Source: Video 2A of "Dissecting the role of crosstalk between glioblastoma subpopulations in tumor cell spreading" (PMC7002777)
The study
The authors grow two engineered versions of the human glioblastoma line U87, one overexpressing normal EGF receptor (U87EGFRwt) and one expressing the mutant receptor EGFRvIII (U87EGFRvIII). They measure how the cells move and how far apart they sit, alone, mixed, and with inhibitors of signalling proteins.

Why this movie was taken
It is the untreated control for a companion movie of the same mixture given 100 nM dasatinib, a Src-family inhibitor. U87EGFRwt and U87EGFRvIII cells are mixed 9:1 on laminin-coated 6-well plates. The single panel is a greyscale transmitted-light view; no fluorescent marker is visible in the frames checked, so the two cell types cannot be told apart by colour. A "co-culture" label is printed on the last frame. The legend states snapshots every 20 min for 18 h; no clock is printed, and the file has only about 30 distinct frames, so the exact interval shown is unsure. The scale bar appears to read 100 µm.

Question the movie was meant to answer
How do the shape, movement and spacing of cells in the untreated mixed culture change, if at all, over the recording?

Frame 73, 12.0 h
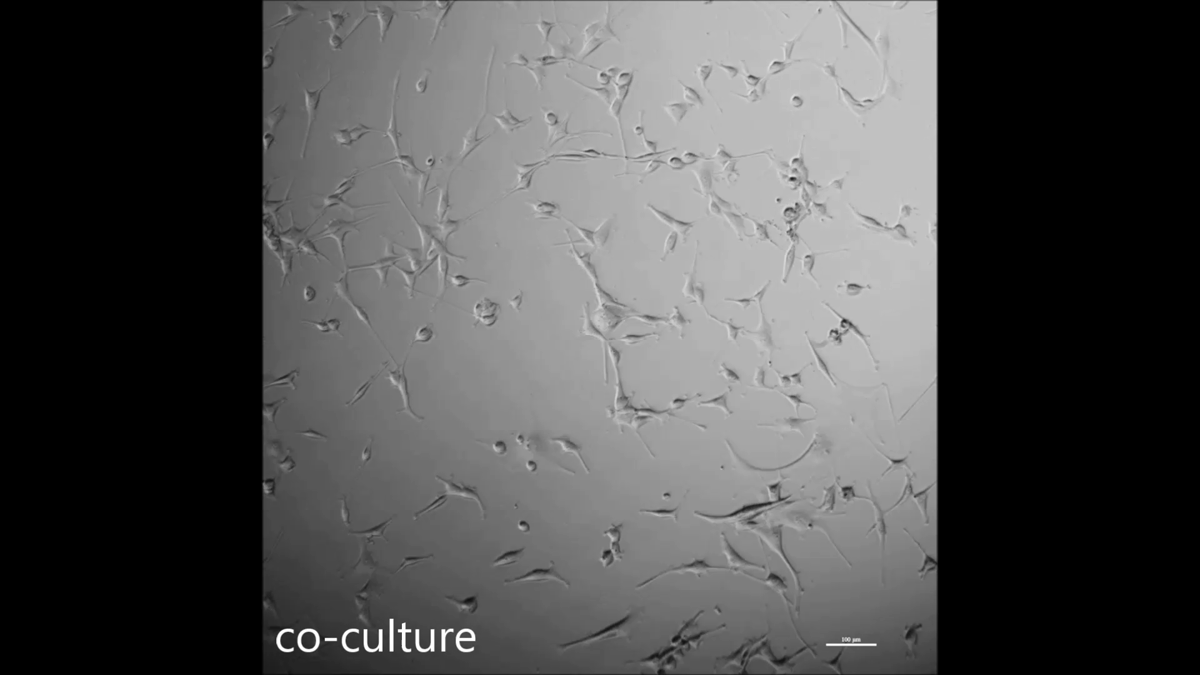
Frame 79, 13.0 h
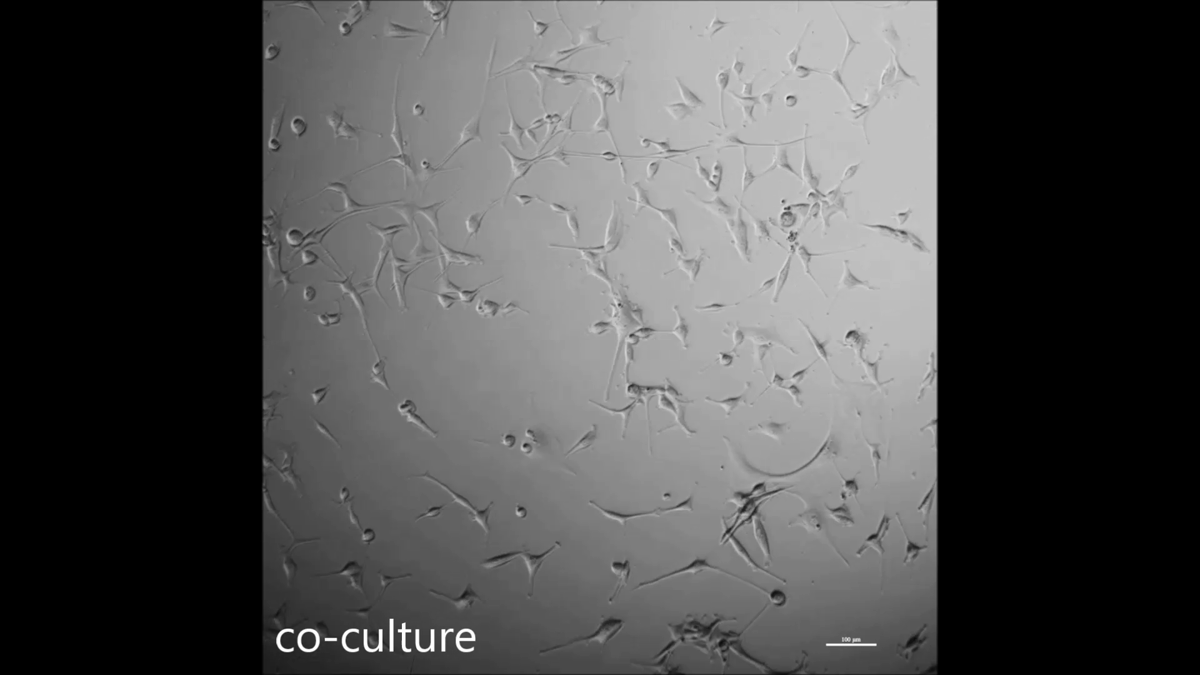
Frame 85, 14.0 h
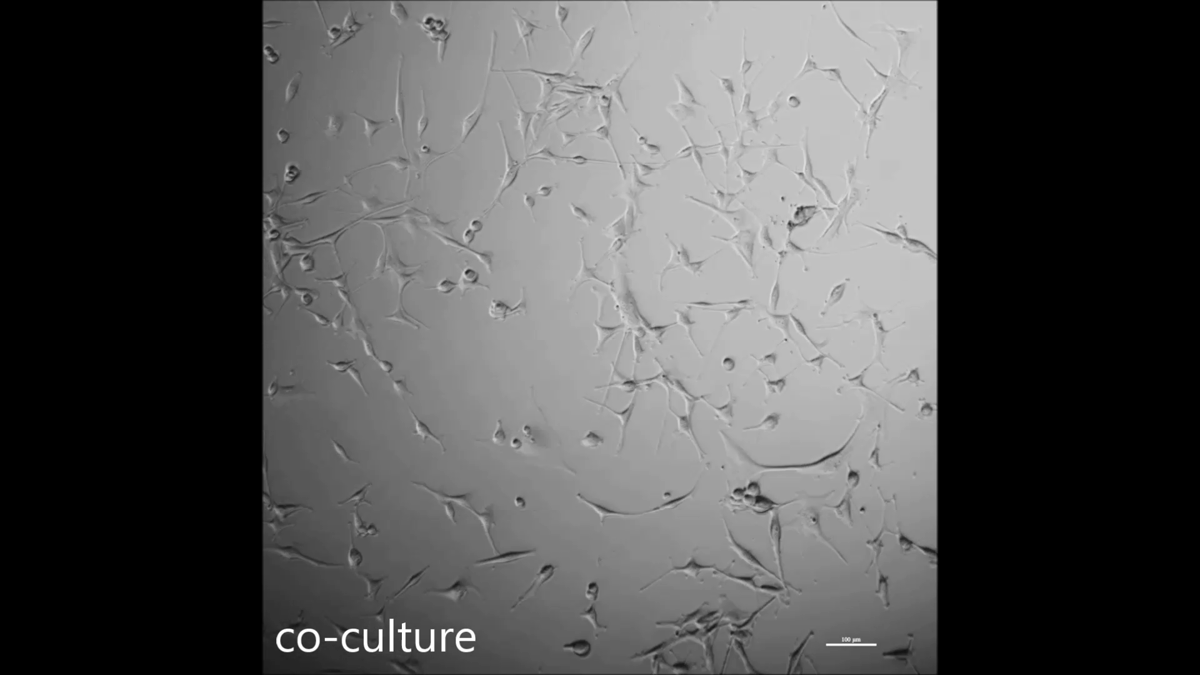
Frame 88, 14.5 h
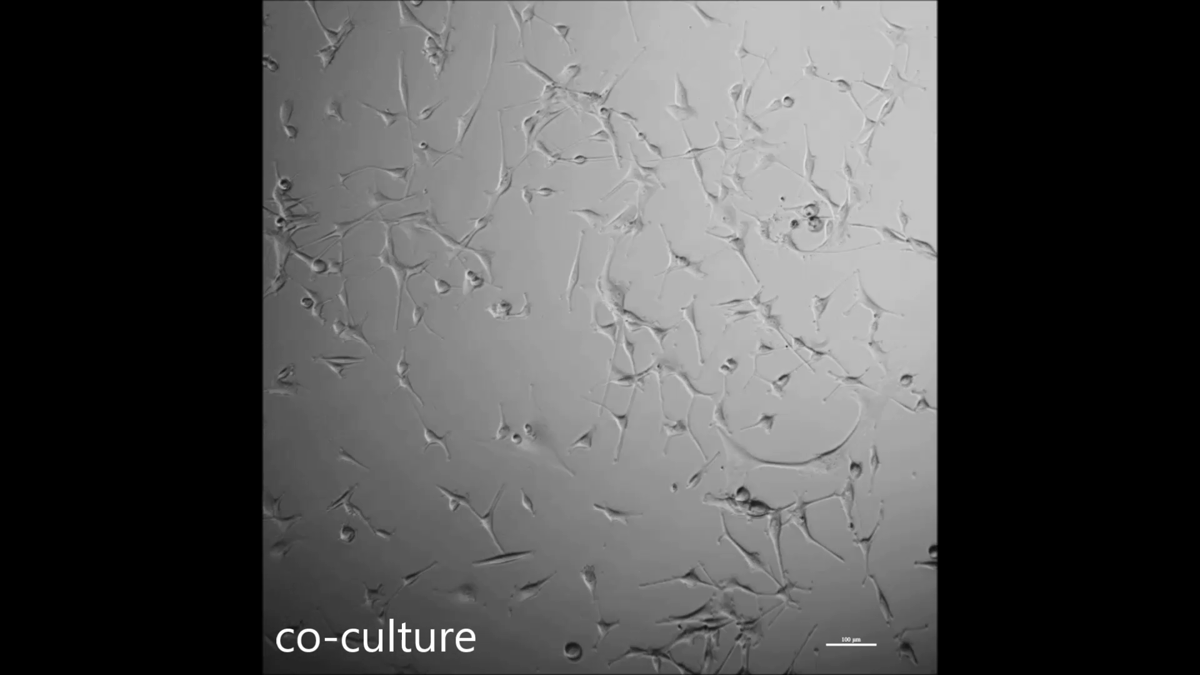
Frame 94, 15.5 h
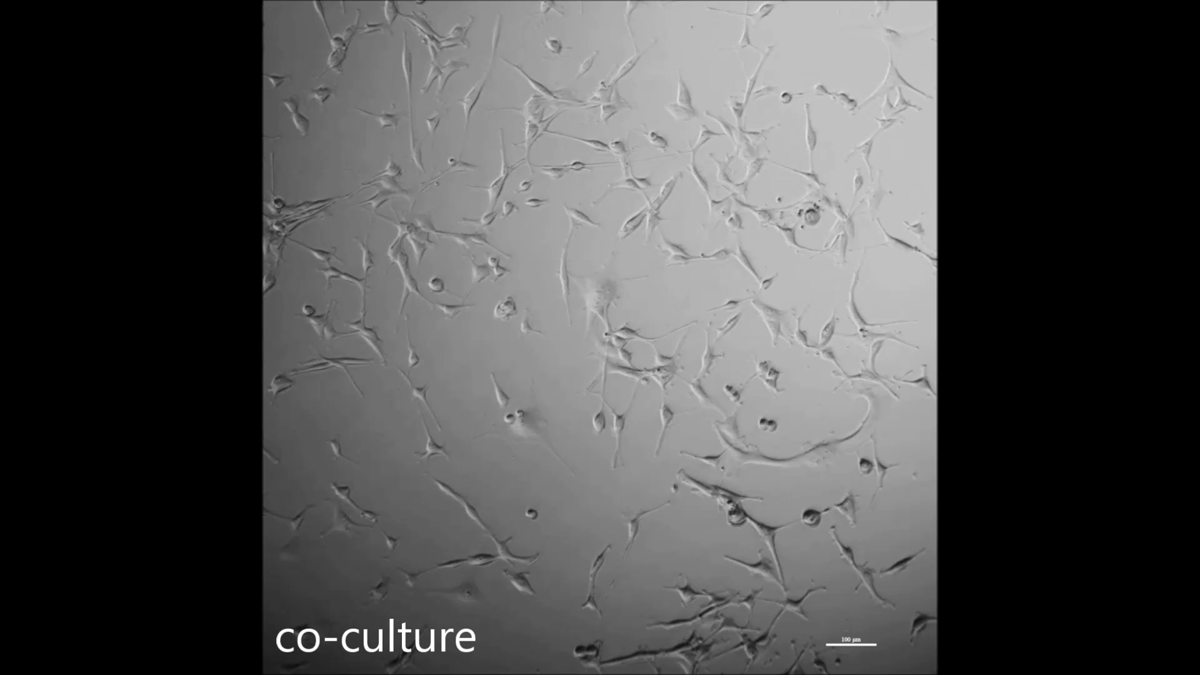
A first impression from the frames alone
A giant, nearly stationary cell goes from a broad sheet to a strap about 300 µm long with its nucleus on the contractile arc. Frames: a faint cell with a granular centre sits here from the first frame, and the centre shifts only a few tens of µm while its neighbours turn over. From about 11 h a smooth concave edge appears, ending beside that centre. By 14.5-15.5 h the granular centre lies on the outer side of the arc itself, and by 18 h the arc is a shallow strap with one end released. The earlier notes treated the arc as a margin; the later position of the nucleus suggests the whole cell narrowed onto that margin over about 6 h. Known: concave edges pinned between adhesions carry tension. Inference: gradual loss of the free lamella leaves only the pinned contractile edge, perhaps in a polyploid or senescent cell.

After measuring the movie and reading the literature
Giant flat tumour cell narrows into a strap
In one untreated glioblastoma culture, one very large flat cell appeared to lose its sheet and end as a curved strap about a third of a millimetre long with its granular centre on it; of three large cells followed, all narrowed but only this one became a complete strap.

What cannot be shown comes first: without a membrane label I cannot prove that one cell owns the whole strap, and tension, ploidy and senescence are untested.

Most cells here are small spindles that change greatly between successive images. In the lower-right quarter there is instead a faint sheet with a dark granular centre, present from the first frame. The centre ends about 49 µm from its start, having strayed up to about 78 µm; a fixed dust spot shows no drift.

Until frame 64 a spindle cell lies along the sheet's upper-left margin. When it moves off, a smooth concave edge remains. At frame 73 it is nearly circular, with a radius of 93 µm over a 174 µm chord. Traced area then falls from 22,300 µm² in frame 76 to 8,800 in 94 and 6,800 in 109, while the granular centre passes from behind the edge to its outer side and into the strap. The final strap is about 335 µm from tip to tip.

So the observation holds as one event. It is 1 of 3 large cells followed: all three narrowed, one became a complete strap.

The best reading is one cell losing its lamella and remaining as its margin. The line is unbroken in frames 82-94 and carries one visible centre. Several measurements cut against it. My outline reached the left foot only from frame 67, onto ground where another flat cell had been, so an end-to-end pair remains possible. The edge lengthens from about 203 to 370-400 µm, so it is not a simple shortening contractile edge. Pinned arcs in U2OS cells widen with span; here radius fell as chord rose in frames 70-76, and the trend for the first seven arcs is p=0.052.

In Video 3A, also untreated, a giant vacuolated cell narrows with concave edges and long arms. Its traced area wavers, and the final rise is within tracing error, so I do not claim a reversible cycle. A second large cell in the main movie narrows and broadens by eye only. Giant flat PC3 cells are described as alternating elongation and rear contraction, and giant cells are known in irradiated U-87 cultures.

The source text, Figs 2, 5 and 6 and the supplement legends report speed, spacing and clustering, not this cell. Hours are unreliable: frames 16-18 are black, 13 duplicates 46, and 19-34 are held.

Verdict: a real single event of a mechanically known kind.

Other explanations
1. Two cells end to end, the left arm belonging to another flat cell (about 30%). For: a flat cell with its own centre sat near (745,430) in frames 19-46; the outline of the giant cell gains this ground only between frames 58 and 67; the line thins between two dark segments in 103-109. Against: a spindle body leaves that site in frames 64-73 while the arc stays; the line is unbroken in 82-94; no second granular centre is seen in the strap, though resolution is 2 µm/px. Untested without a membrane label.

2. A passing spindle cell exposed or carved the margin (about 50% as a contributing trigger, not exclusive). For: it lies along the margin until frame 64. Against as the whole story: area continues to fall in frames 76-94.

3. Focus, shading or drift artefact (<3%). The measured dust spot moves <1 px and the arc keeps high contrast over 14 images.

4. Splice artefact (<3% for frames 67-109; splices found only earlier).

5. Division or death (<5%). No rounding, blebbing or daughter by frame 109, by eye.

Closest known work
Nearest opened: PMC8391736 (passages). U2OS cells on cross-shaped micropatterns form circular invaginated actin arcs whose radius rises with spanning distance (r = 0.63). Same: a smooth near-circular concave edge between two feet. Differs: typical radius about 10 µm, static patterned cells, actin and myosin labelled, no whole-cell collapse onto the arc. My trend agrees in direction only over all 13 frames and is p=0.052 for the first seven.

PMC10338627 (passages): enlarged cisplatin-induced PC3 cells are flat and move by alternating pseudopod elongation and trailing-edge contraction. Same: giant flat cells that elongate and retract. Differs: prostate line, drug-induced, qualitative, no strap.

PMC9865596 (passages): multinucleated giant cells in irradiated U-87 and LN-229 cultures. Same: giant cells in the parental line. Differs: irradiated, nuclear size, no shape dynamics.

Not opened, abstract only: PMC4714978 (arcs fuse into ventral stress fibres), PMC10482382 (actin cables at concave fronts). Four searches on giant or glioma cell shape gave nothing closer.

Left as new: one unlabelled example in which a giant glioblastoma cell appears to narrow wholly onto an arc with a radius of about 93 µm or more.

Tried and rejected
The frame 67 trace jumped to a neighbour and was dropped. The radius-chord correlation as proof of line tension: rejected (hand-set ends, dependent frames, p=0.052 in the first seven, radius falling in frames 70-76). Re-spreading of the 3A cell as proof of a reversible cycle: withdrawn, because the rise from 12,800 to 16,600 µm² is within tracing error. The bipolar cell of Video 2B as a repeat: rejected, already spindle-shaped with no preceding sheet. No hourly rate is given because the early movie is spliced. Senescence and polyploidy cannot be scored without labels.

